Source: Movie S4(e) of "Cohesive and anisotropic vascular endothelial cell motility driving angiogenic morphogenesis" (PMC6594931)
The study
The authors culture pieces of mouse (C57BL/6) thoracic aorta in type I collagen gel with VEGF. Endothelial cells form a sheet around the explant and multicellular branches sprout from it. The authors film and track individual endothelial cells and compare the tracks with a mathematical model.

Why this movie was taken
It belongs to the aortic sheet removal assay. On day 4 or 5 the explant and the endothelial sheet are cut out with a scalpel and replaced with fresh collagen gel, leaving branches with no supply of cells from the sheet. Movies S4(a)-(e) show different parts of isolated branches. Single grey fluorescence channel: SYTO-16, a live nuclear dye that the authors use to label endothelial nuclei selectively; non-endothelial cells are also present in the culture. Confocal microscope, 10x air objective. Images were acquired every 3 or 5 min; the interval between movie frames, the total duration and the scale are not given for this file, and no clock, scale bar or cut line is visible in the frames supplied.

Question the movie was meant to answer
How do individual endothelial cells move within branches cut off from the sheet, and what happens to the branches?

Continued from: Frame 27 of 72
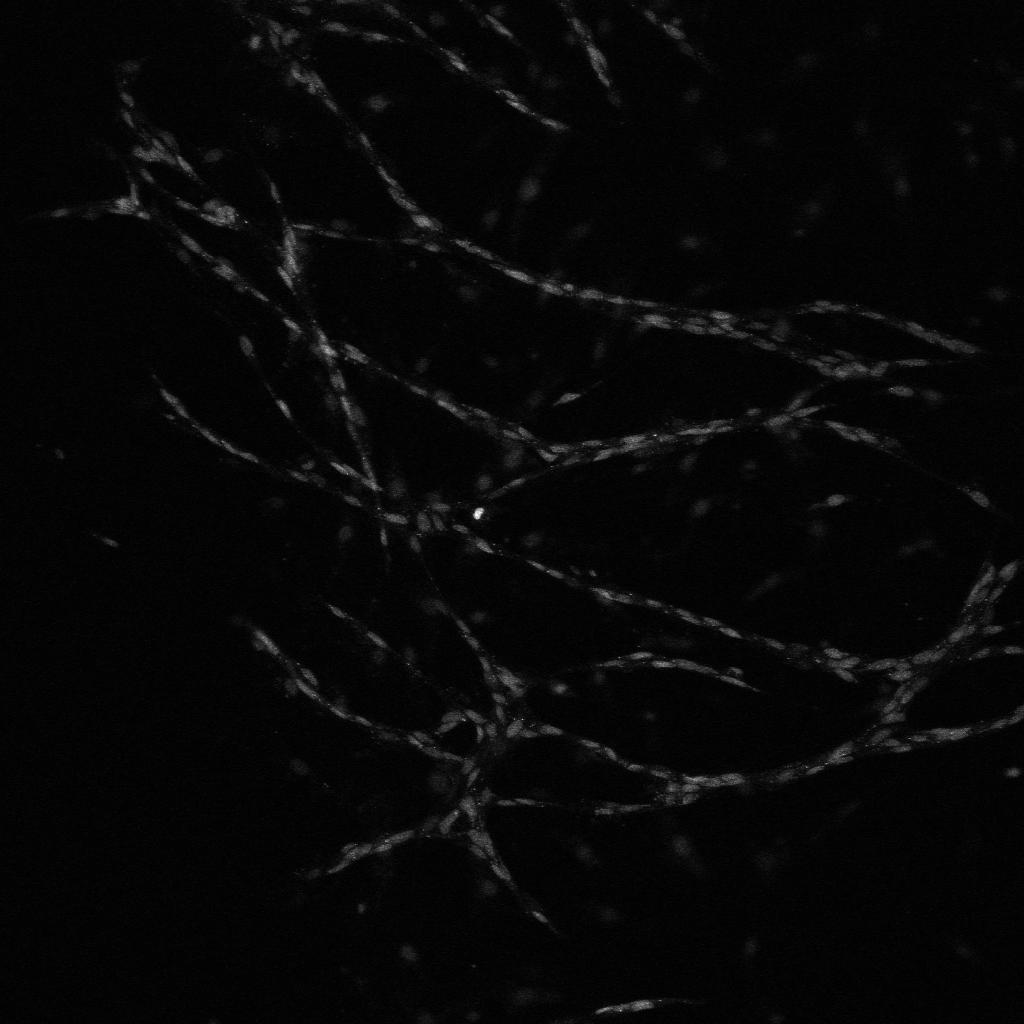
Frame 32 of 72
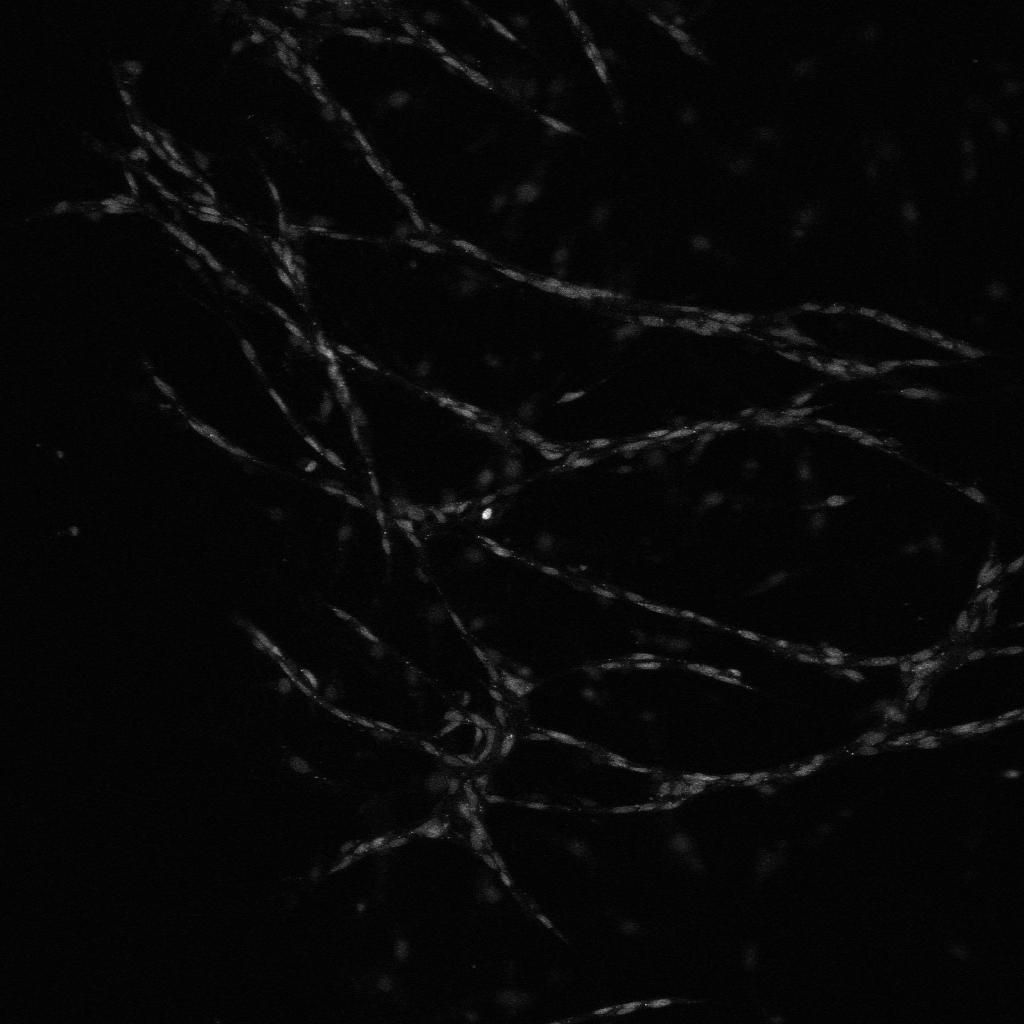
The endothelial cells are rerouting the central junction. Nuclei come down the sparse link from the upper branch while junction nuclei shift toward it, so a near-continuous row now joins the two. The cell that turned back from the right-hand branch reaches the junction and joins this row, while the cell it passed keeps moving outward, so the gap between junction and branch reopens. One connection is strengthened partly with a cell taken from another, though an unlabelled bridge could persist.

At the far left, clumped nuclei spread back into a row along the arm I thought had broken. Retraction was therefore reversible; a surviving cytoplasmic bridge or matrix track probably guided the return. The leader there has stopped advancing.

Beside the lower junction, a dim rounded nucleus condenses and splits into two that quickly move more than two nuclear lengths apart. It lies off the branch axis, so it is probably a pericyte or other non-endothelial cell; in aortic rings pericyte daughters migrate in opposite directions, while endothelial division on sprouts is rare [PMC6770602]. At the lower junction itself, nuclei curve closely around an opening; a lumen cannot be inferred from nuclei alone.

The bright body barely moves as cells pass, consistent with debris. A second nucleus, beside the left branch, has become compact and brighter, perhaps condensing before death or division.

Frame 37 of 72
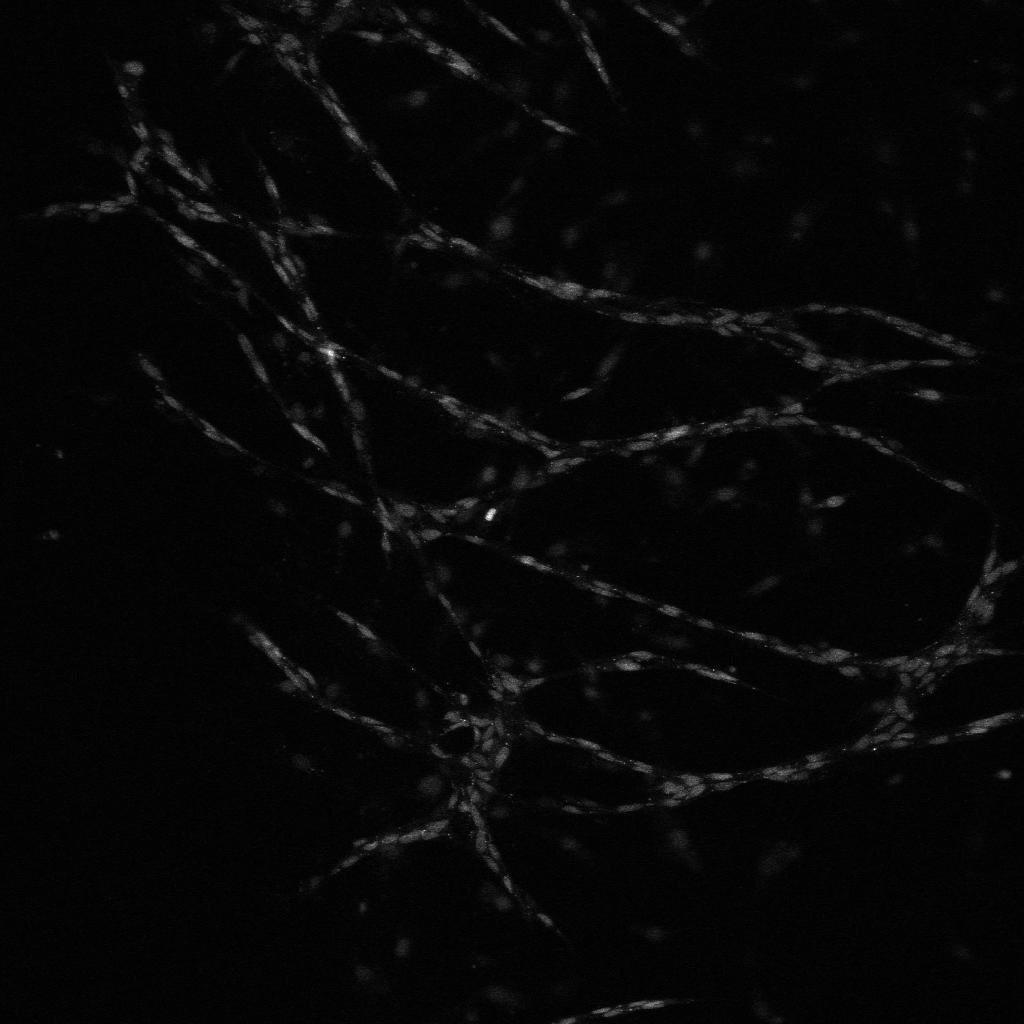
The endothelial cells have closed the central gap again while emptying links elsewhere, so connections in the isolated network fill and thin as individual cells come and go. At the central junction, one nucleus edges out along the right-hand branch, and others again bridge much of the stretch that had just reopened.

In the upper network, the lowest nuclei of the incoming branch have crowded into the main branch without followers, leaving a short gap behind them. The thin link to the left-hand neighbour has also lost nuclei from its middle, so its earlier reinforcement was temporary. The lower junction's lower link thins near its base. A faint strand still spans some depleted stretches, suggesting surviving cytoplasm or matrix tracks that cells could re-enter.

The far-left leader edges outward again. The lower junction's opening keeps its size and its rim of curved nuclei, so cells are probably holding position around collagen or another cell. The second compact nucleus dims abruptly without visible daughters, favouring degradation or loss of focus over division.

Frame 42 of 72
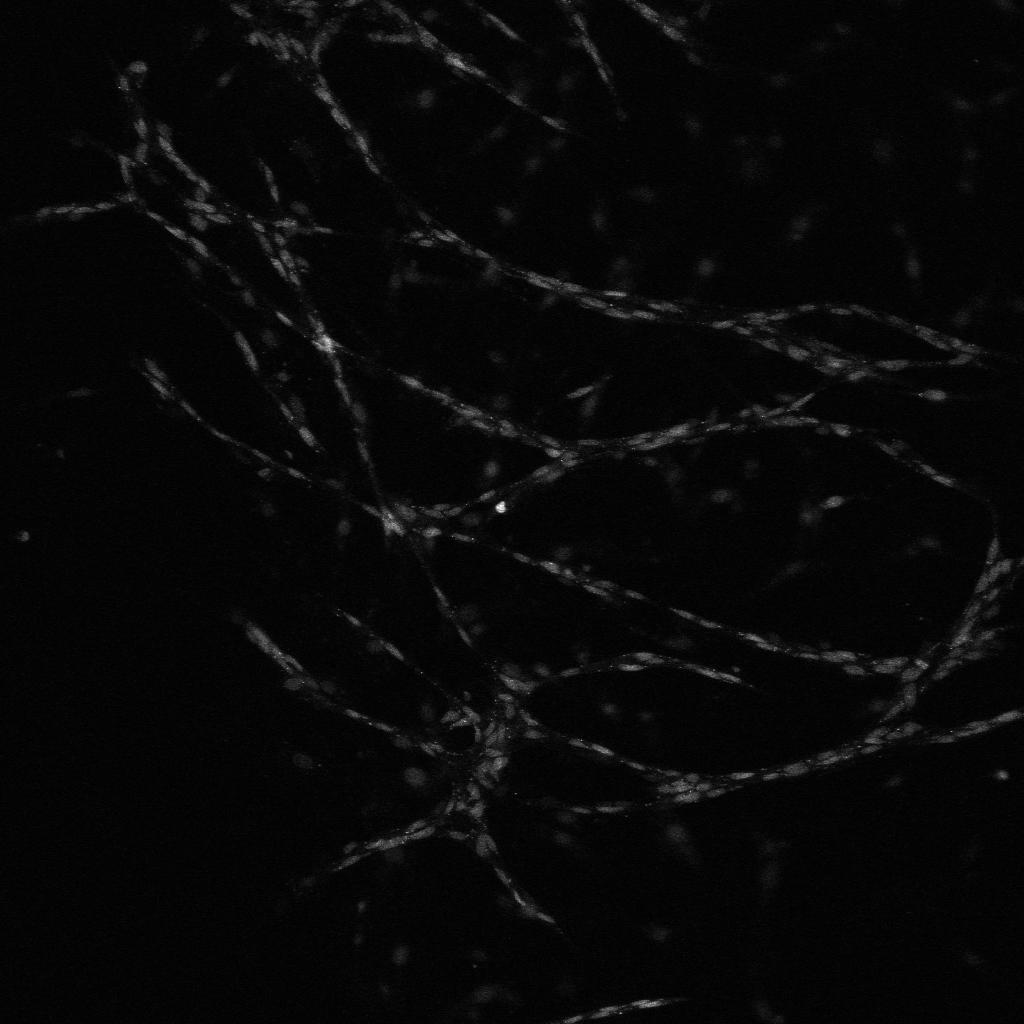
The endothelial cells are smoothing their distribution near the central junction, drawing on cells already in the network. Along the left branch, nuclei spread through the sparse stretch between its outer segment and the junction, making a near-continuous single file. The row rising to the upper branch also becomes straighter and more even, perhaps because cells joined end to end share contractile tension. The nucleus that had pushed below the junction is drawn back into it, so my possible side sprout was a short-lived excursion.

On the far right, the opposed ends of two arms close in along a faint strand that already links them. A nucleus pushes forward from the lower arm's tip, and a follower moves up behind the upper arm's leading nucleus, which itself draws back slightly. This is probably the start of an anastomosis guided by that strand, although overlap in depth is possible.

Redistribution still has costs: the upper branch loses nuclei beside its left-hand crossing, and the thin upper link has not refilled. The far-left leader advances slightly. The bright body loses its two-lobed outline without separating, further weakening division and fitting persistent condensed chromatin.

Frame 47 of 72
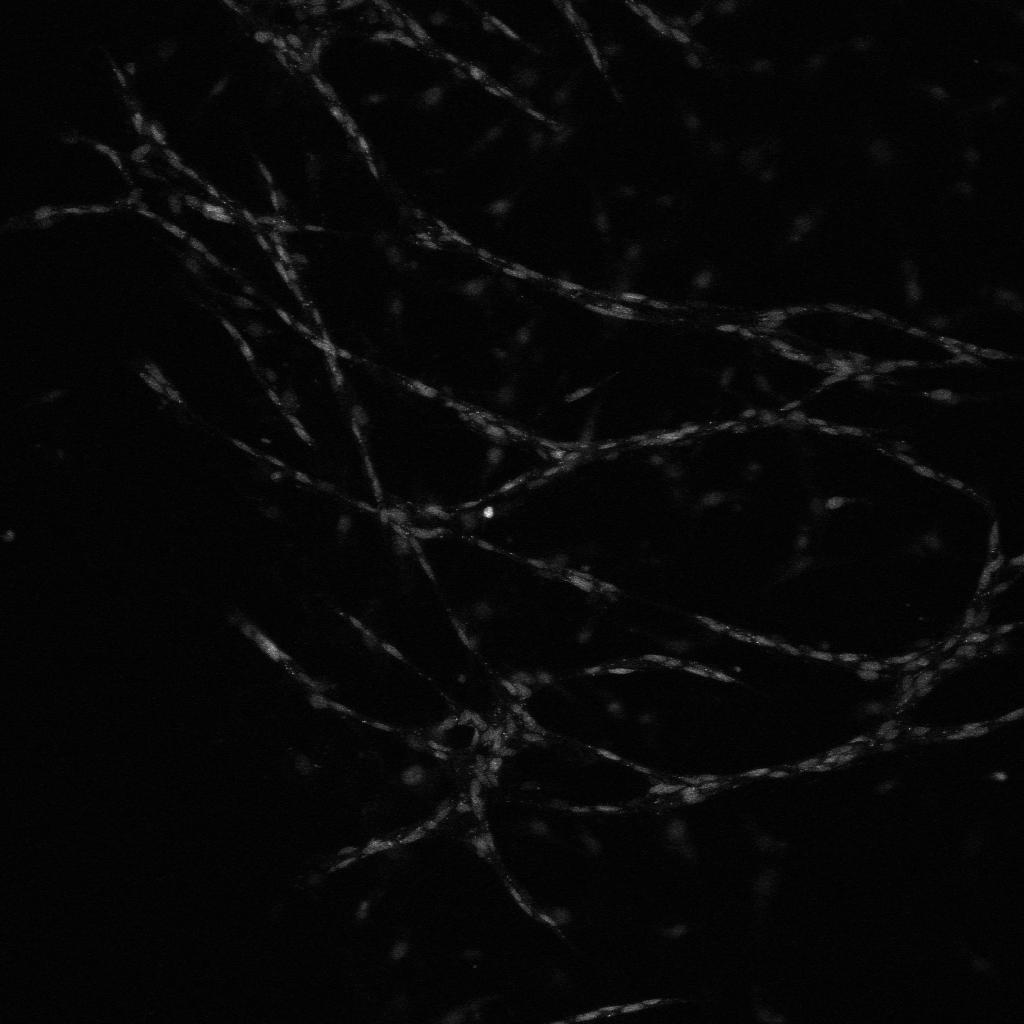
The endothelial cells are rewiring the far-left network, swapping one connection for another. Nuclei from the upper tip have left the arm leading down to the leader's branch and now line up with the neighbouring arm. Other nuclei occupy a faint extension beside the old arm, making a short outward-pointing branch. The cells probably exchanged junctional partners, although branches overlapping in depth could mimic a new join.

Elsewhere, cells are still pulling apart without full replacement. In the right-hand branch, nuclei gather in a cluster as those beyond it move away, progressively opening a mid-branch gap, while the nuclei nearest the central junction travel back toward it. The left branch also loses nuclei behind its tip, so the local smoothing I described did not last. In the strand below the central junction, the upper nucleus climbs toward the junction while another emerges from the junction to meet it, again redistributing existing cells both ways.

The lower junction's opening persists with cells around its rim, so the encircling arrangement is lasting. The bright body rounds up and shifts slightly, without dividing.

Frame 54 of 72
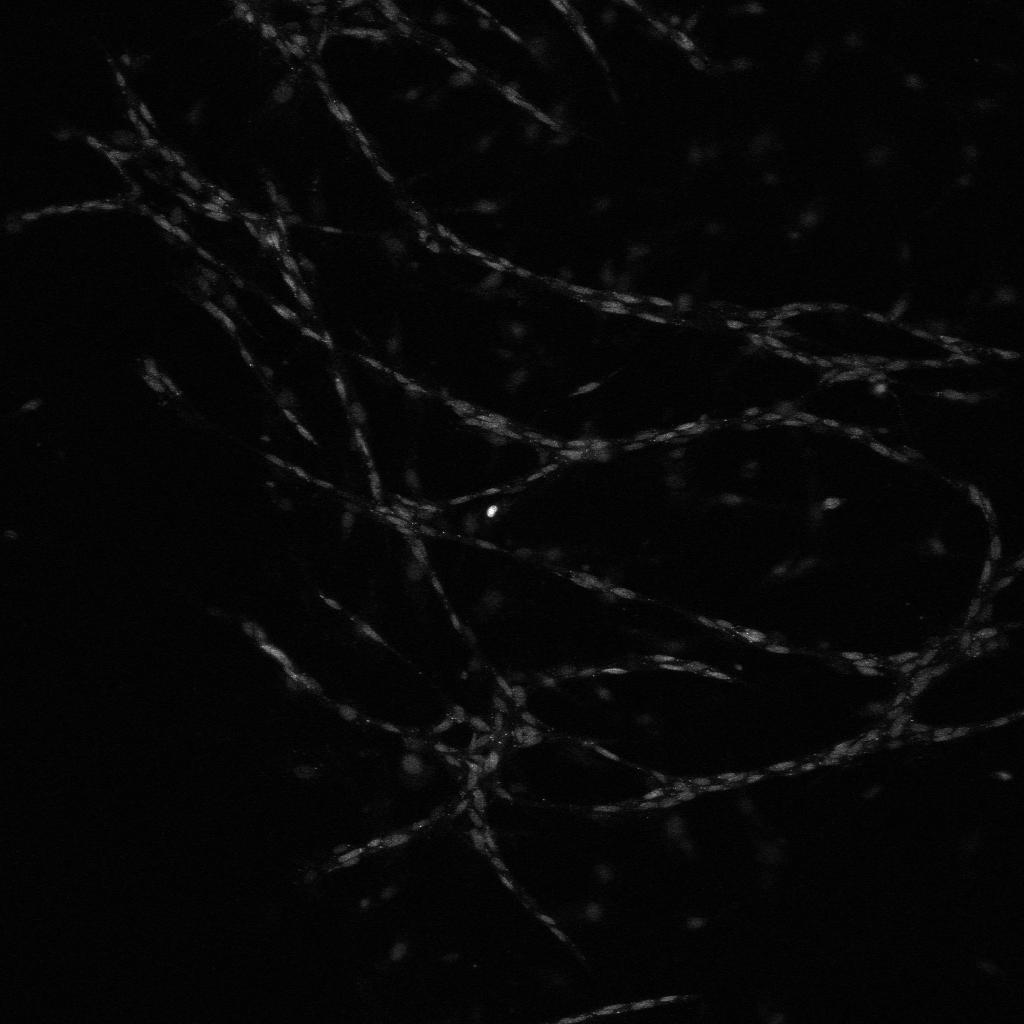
The endothelial cells turn the central junction into a relay, filing into it from the right-hand branch and leaving it down the strand below. On the near part of the right-hand branch, one nucleus travels back until it merges with the junction and a second follows it in. Meanwhile, two nuclei from the junction advance down the strand toward the lower junction and even it out. Cells thus reach a sparse link from inside the network, though individuals cannot be followed through the crowd. Farther along the right-hand branch, the cluster loosens and its front nucleus heads outward, narrowing the mid-branch gap.

On the far right, the two opposed arms join: nuclei from both sides now form a continuous row around the bend that a faint strand had bridged. A gap opens behind them in the upper arm as its cells move apart. This is probably an anastomosis, although nuclei cannot show fused junctions or a shared lumen.

Elsewhere, the left branch's nuclei draw toward the central junction while its tip cluster stays, widening the gap between them. The far-left leader and the lowest tip still advance, and two nuclei in the short upper-left branch of the lower junction move outward without visible followers.

The far-left rewiring largely persists, and so does the lower opening. The bright body only changes outline.

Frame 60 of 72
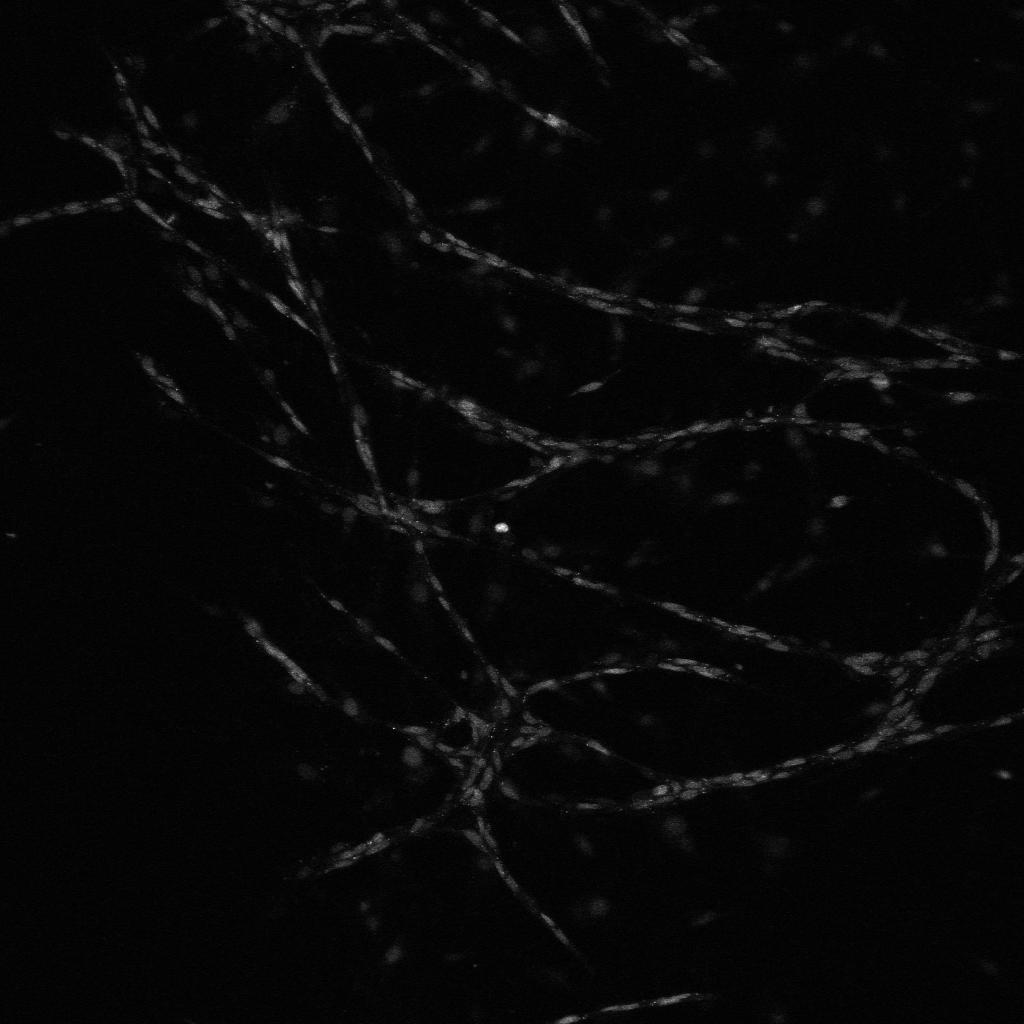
The endothelial cells keep draining from the right-hand branch back into the central junction, leaving the branch's near stretch sparse. The nucleus nearest the junction moves inward until it joins the crowd. In the opposite direction, one nucleus leaves the mid-branch cluster, crosses the gap beyond it and reaches the outer group, so the gap shifts but stays open. Cells on one branch again choose their own direction. The link rising to the junction's right also parts, its nuclei drawing toward opposite ends. On the left, cells collect at the junction's edge while the rear of the tip cluster begins to draw inward; a faint strand still joins them, supporting a persistent cytoplasmic or matrix bridge.

The strand to the lower junction is now straighter and more continuously populated, probably because connected cells share tension along it.

At the far left, the leader reaches the edge of view and the rewired short branch extends outward, so this new sprout is lasting. The two nuclei in the lower junction's short upper-left branch have shifted back, despite a faint process ahead of them, so their unsupported advance was temporary.

The bright body stays compact and drifts toward the right-hand branch, undivided. A faint thin process runs from it for a few frames, hinting that it sits in or on another cell.

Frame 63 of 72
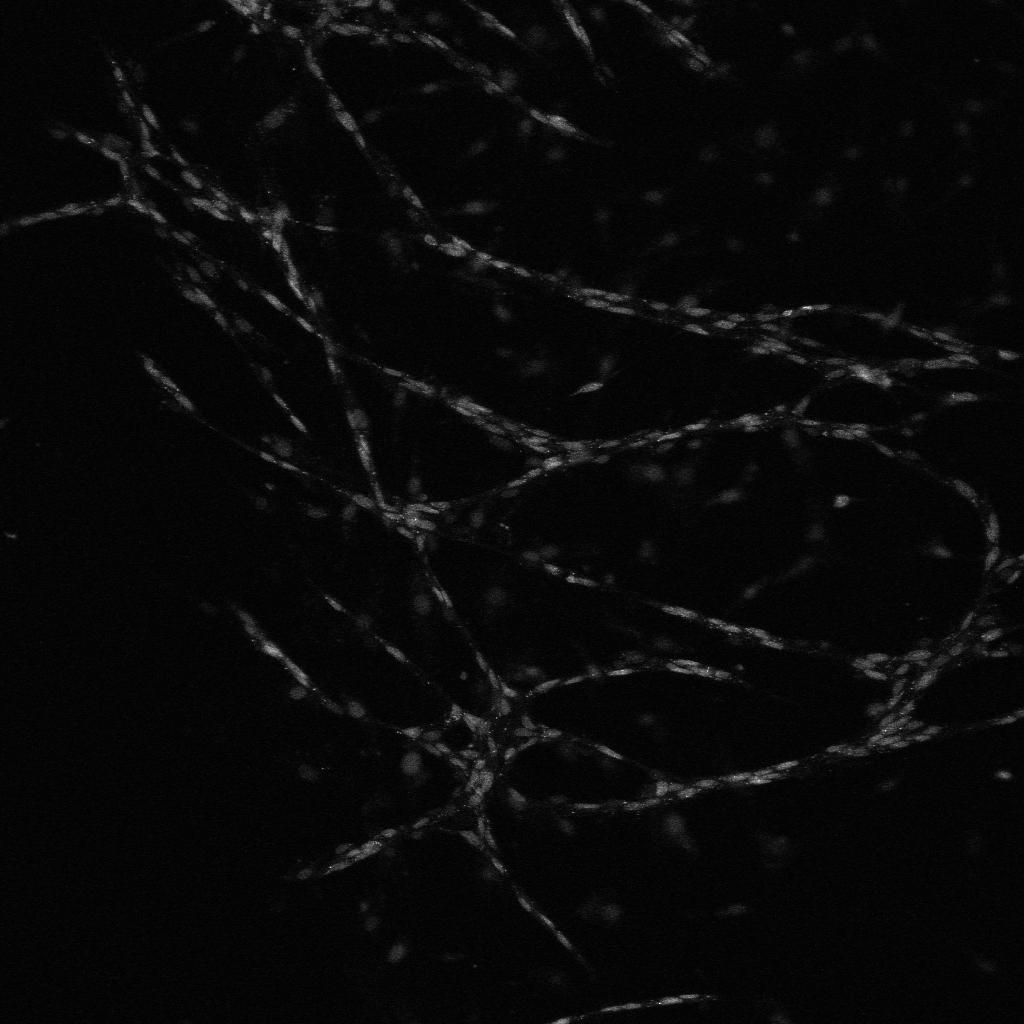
The long-lived bright body finally breaks up or is degraded. It stays compact at first, then abruptly shrinks to a small dim remnant and ends as two faint specks, while neighbouring nuclei stay sharp and no daughters emerge. This strongly favours dead, condensed chromatin over a mitotic or motile cell. Membrane rupture or digestion inside an unseen phagocyte could both release or destroy the dye-bound DNA, although leaving the focal plane is not fully excluded.

The endothelial cells barely react, and their redistribution stays slow. Cells at the central junction bunch more tightly, leaving the start of the right-hand branch sparse. Farther along, two nuclei shift back toward the junction while the nucleus that crossed the mid-branch gap continues outward, widening that gap. In the lower junction's short upper-left branch, the rear nucleus moves inward while the front one stays, again separating leader from follower. The lowest tip still edges outward.

In an arm at the far right of the upper network, one nucleus brightens, stretches along the branch and parts into two pieces. A division along the branch axis or the tearing of a dying nucleus could both look like this.

